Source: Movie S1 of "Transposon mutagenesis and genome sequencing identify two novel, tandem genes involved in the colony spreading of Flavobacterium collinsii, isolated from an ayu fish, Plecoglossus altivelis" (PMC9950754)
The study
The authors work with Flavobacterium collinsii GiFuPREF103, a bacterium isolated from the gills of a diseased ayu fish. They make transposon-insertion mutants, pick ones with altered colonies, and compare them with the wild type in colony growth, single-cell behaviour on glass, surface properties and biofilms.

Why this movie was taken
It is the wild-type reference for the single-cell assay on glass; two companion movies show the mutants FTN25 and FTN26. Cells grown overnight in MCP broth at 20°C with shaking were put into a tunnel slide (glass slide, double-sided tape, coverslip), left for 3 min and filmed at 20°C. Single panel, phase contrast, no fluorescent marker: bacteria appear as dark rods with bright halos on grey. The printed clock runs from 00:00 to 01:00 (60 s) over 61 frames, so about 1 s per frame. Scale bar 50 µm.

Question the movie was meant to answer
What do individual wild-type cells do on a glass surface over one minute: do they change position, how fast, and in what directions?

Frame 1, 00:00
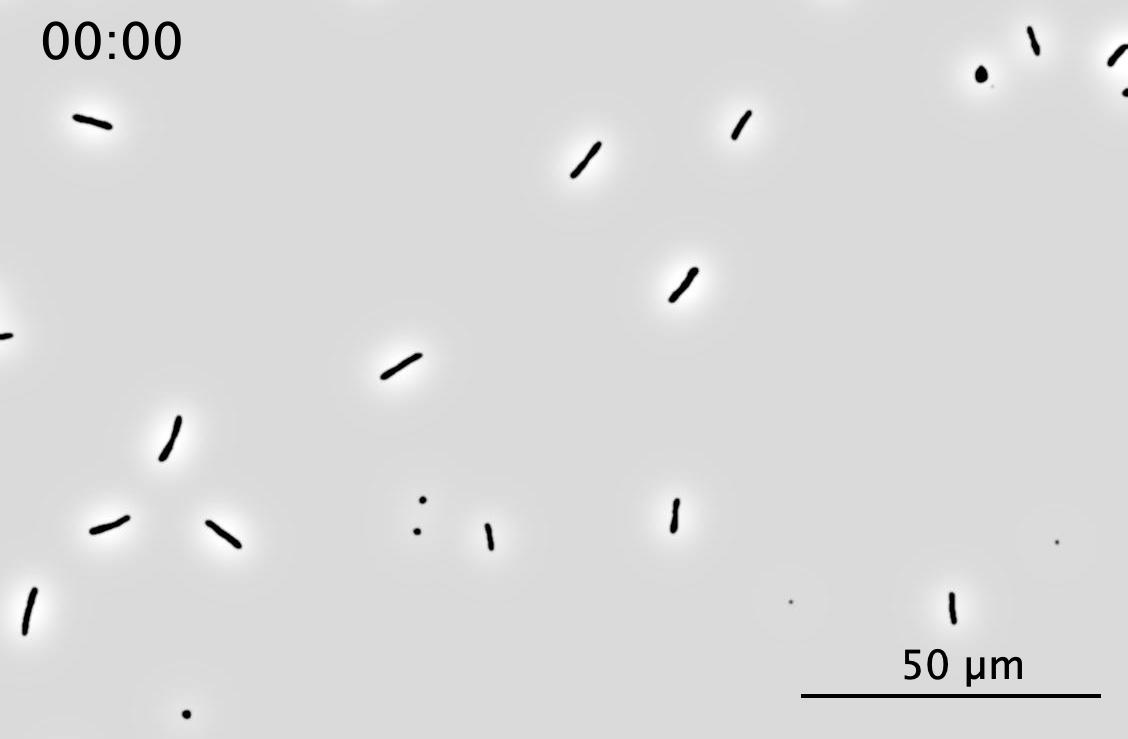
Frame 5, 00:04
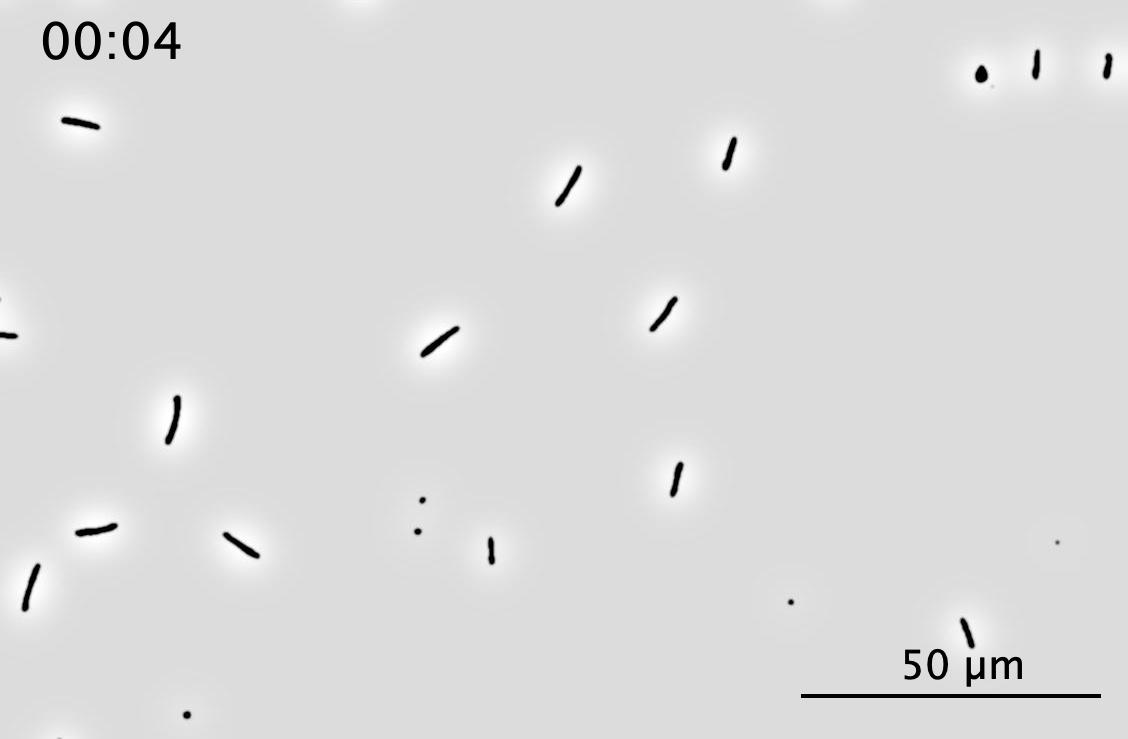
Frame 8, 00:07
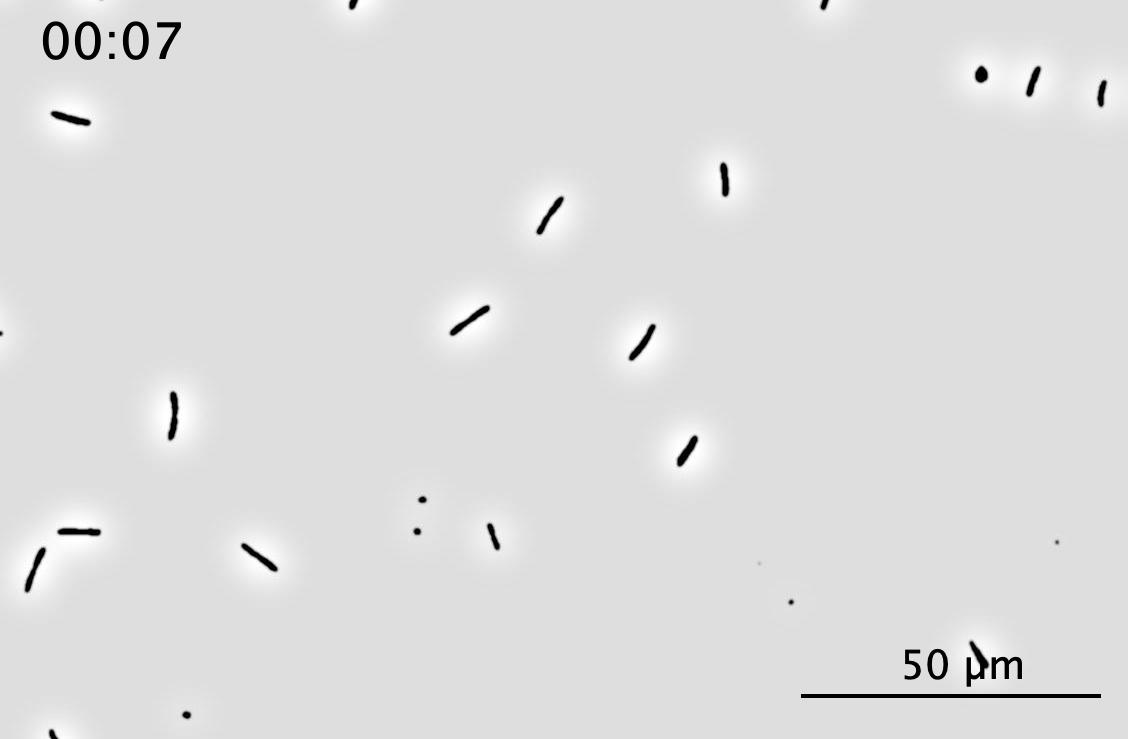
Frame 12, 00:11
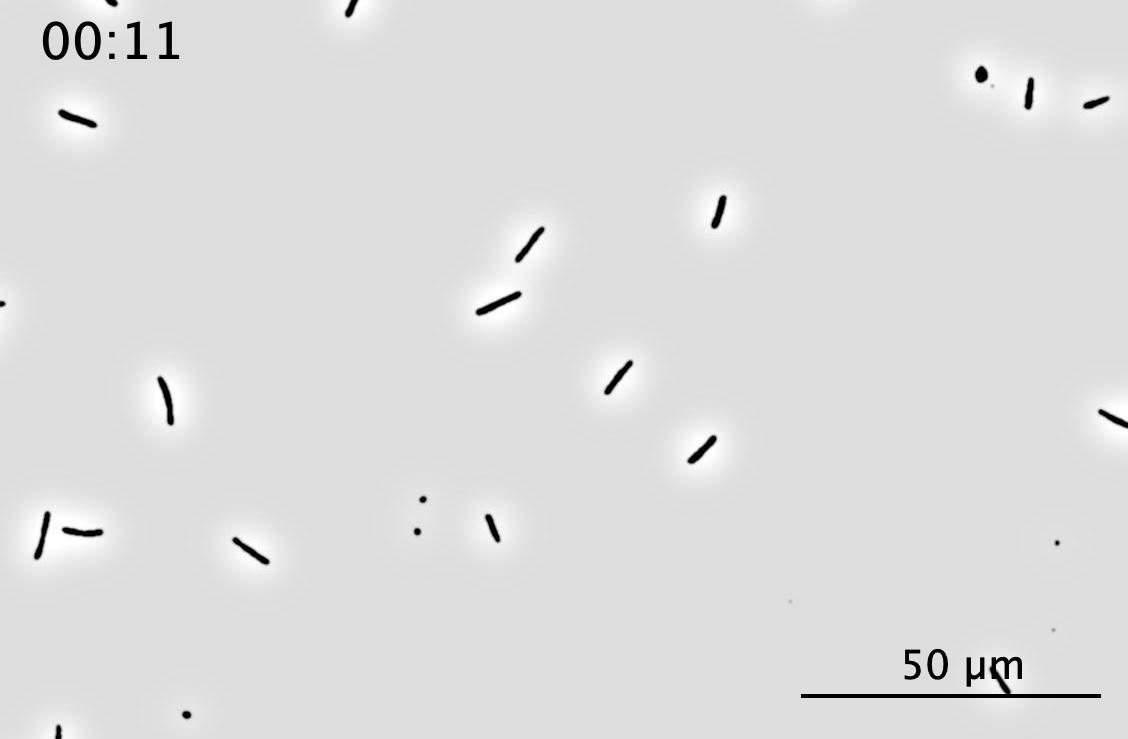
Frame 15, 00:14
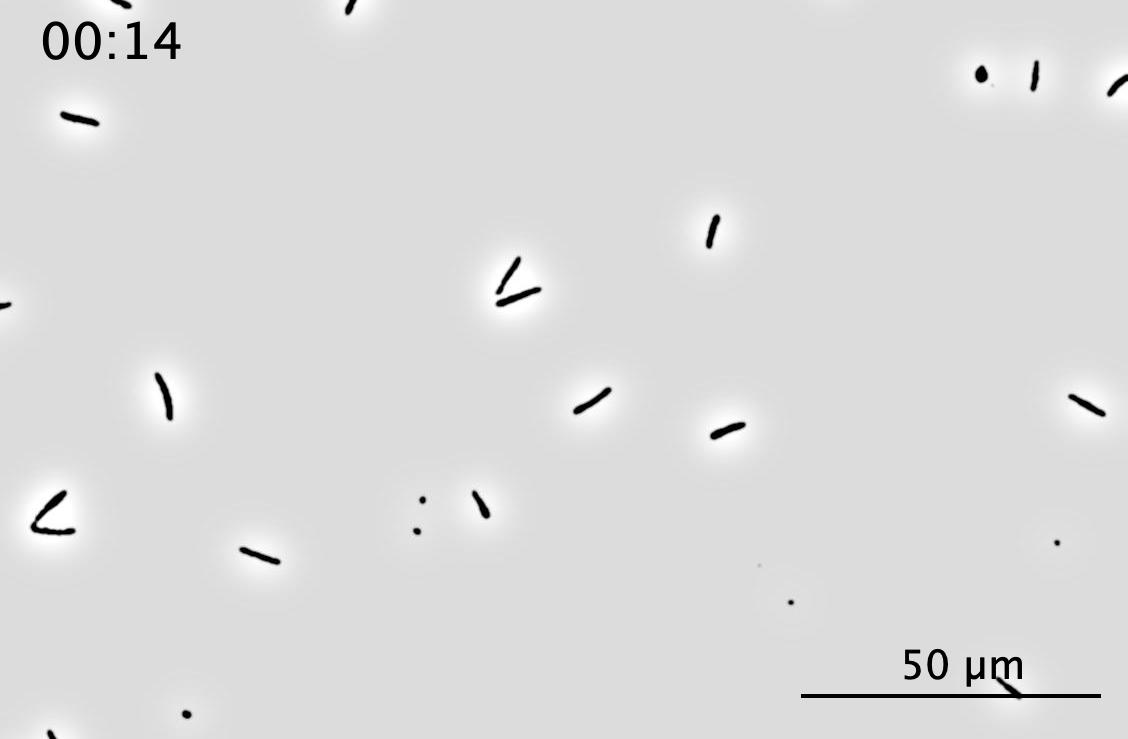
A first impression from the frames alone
Over tens of seconds the slow cells mostly rotate the same way (counterclockwise as displayed), a bias missed by second-to-second comparison. The notes found no shared turning bias, but they compared turns over 1 to 3 s. Axis angles estimated by eye across the whole movie suggest otherwise. The upper-left shuttler turns about 60° counterclockwise from 00:07 to 00:36, through several reversals, then swings part way back. The curved left rod turns about 60° or more from 00:00 to 00:26 with little travel. The rod left of the dots turns about 60° from 00:00 to 00:54. The scale-bar rod turns roughly 90° from 00:00 to 00:29. The short far-right rod turns about 100° from 00:23 to 00:51. The sharp pivot at 00:39 has the same sense. Several fast runners drift the other way (the uppermost central rod slightly, the rod that passes the two dots by about 30 to 40°), so any bias may appear only when net thrust is low. In F. johnsoniae adhesins follow a helical track, so cell rolling against the glass could give a yaw whose sense does not depend on which pole leads. That link is inference. Angles are by eye, the sample is small, and the image parity is unknown.

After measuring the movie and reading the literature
Counterclockwise turning in picked slow cells only
All six slower bacteria picked out by the first reader did end up turned counterclockwise, but the six other slow cells in the same film split three to three and the two mutant films do not repeat it, so a shared turning bias is not shown.

The decisive tests for a turning bias cannot be run: there is no second wild-type glass movie, and the passages read do not say which wall was filmed or whether the image is mirrored. The tests that could be run mostly went against it.

The reader noticed that slower wild-type Flavobacterium collinsii cells turn counterclockwise over tens of seconds. I fitted cell axes through all 61 frames. All six named cells do end counterclockwise: the curved left rod by 64° by frame 27, the rod left of the dots by 60°, the upper-left shuttler by 68° before swinging back to 44°. The far-right rod's 117° and the scale-bar rod's 98° are measured from trough to peak; their net turns are about 64° and 50°.

The key check is the cells nobody picked. The six unnamed cells below 1.2 µm/s split three to three (+0.37°/s, p=0.59). Strictly slow cells, below 1.0 µm/s, split two to two. With all speeds together, 12 of 20 go counterclockwise (p=0.078). Bodies wander with D near 28 deg²/s, from which I infer nearly 60° of aimless rotation per minute, so turns of this size are expected without a bias.

Some results favour the reader. Named and unnamed slow cells together give 8 of 11 counterclockwise (p=0.021), no single cell is responsible, and slow cells differ from fast ones (p=0.015). These tests reuse the cells that suggested the idea. Retaining collision frames raises p from 0.021 to 0.11, and the first half of the film alone gives p=0.22.

Neither mutant film repeats it (0 of 2). FTN25 has 9 of 26 counterclockwise, with 0.89 power to see the wild-type rate; FTN26 has 8 of 16. Because strain, wall and field all differ, this is lack of support and not a disproof.

Camera rotation is excluded by fixed debris, and one large false turn was a swapped identity.

The source paper reports speed and reversals, not handedness. The nearest paper I opened describes a left-turn bias at starved F. johnsoniae colony edges; its primary source was unavailable. F. johnsoniae cells also roll with a fixed handedness, but a link from roll to yaw is inference and nothing in this film tests it.

I judge this about 75% chance plus selection of cells and windows, 20% a weak real bias, 5% artefact. More wild-type fields of known parity, on both walls, would decide it.

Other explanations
1. Real weak CCW yaw in slower wild-type cells, about 20%. For: 8 of 11, p=0.021; slow-fast difference p=0.015; second half 7/1; in six track segments with both directions of travel, 10 of 12 segment-by-direction means were CCW (uncorrected, and segments 6 and 20 are the same cell, so 5 cells). Against: unnamed slow cells 3/3; <1.0 µm/s 2/2; first half p=0.22; 0 of 2 mutant movies. If the mutants were filmed on the opposite wall the sign could flip, but that is untested and not stated in the passages read.

2. Tracking, collision or field artefact as the main cause, about 5%. For: one collision (f13-16) swapped two identities and made a false -77° step. Against: swap removed; debris shows no rotation of the field. The collision filter does alter the result.

3. Bias only at low thrust, as proposed: contained in rival 1 and mixed. Slow-fast split p=0.015, but rank correlation with speed p=0.095, the slowest cells show none, and three of the cells carrying it move at 1.0-1.2 µm/s, near the published mean of 1.24.

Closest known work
PMC9127263 (opened), the nearest opened: review reporting CCW trajectories and 'left-turn biased cell movement at the edge of the colony' in starved, dense F. johnsoniae (citing Nakane 2021), and CCW Capnocytophaga swarms. Same: sense as described, and gliding family. Differs: dense, starved, colony edge. What would be left as new is only the setting - isolated F. collinsii cells on glass - and that is not established.

PMC8223929 (Nakane 2021, primary source): tried, not in the collection.

PMC9870892 (opened by keyword): body roll CCW seen from the rear, left-handed SprB path, with a conflicting right-handed report. Roll, not yaw.

PMC12239597 (opened by keyword): sheared tethered wild-type T9SS motors rotate mainly CCW. Not gliding yaw.

PMC13104615, PMC8481357 (opened by keyword): no yaw bias found. PMC12956854 (search opening only): chiral gliding in cyanobacteria.

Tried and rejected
- Held-out test on unnamed slow cells: came out against (3/3 of 6).
- Leave-one-out: no single cell makes the slow-cell result (p 0.012-0.041).
- Field rotation: rejected by static debris. False -77° step: identity swap, removed.
- Bias from rare sharp pivots: rejected; steps ≤20° still average about +0.5°/s.
- Frame-level means (+1.5°/s at 0.5-1 µm/s) not used as the test, because frames within a cell are not independent.
- Power on the a check slow set: 1°/s found 72%, 0.5°/s 19% of the time.
- Could not be run: opposite wall, known image parity, second wild-type field.

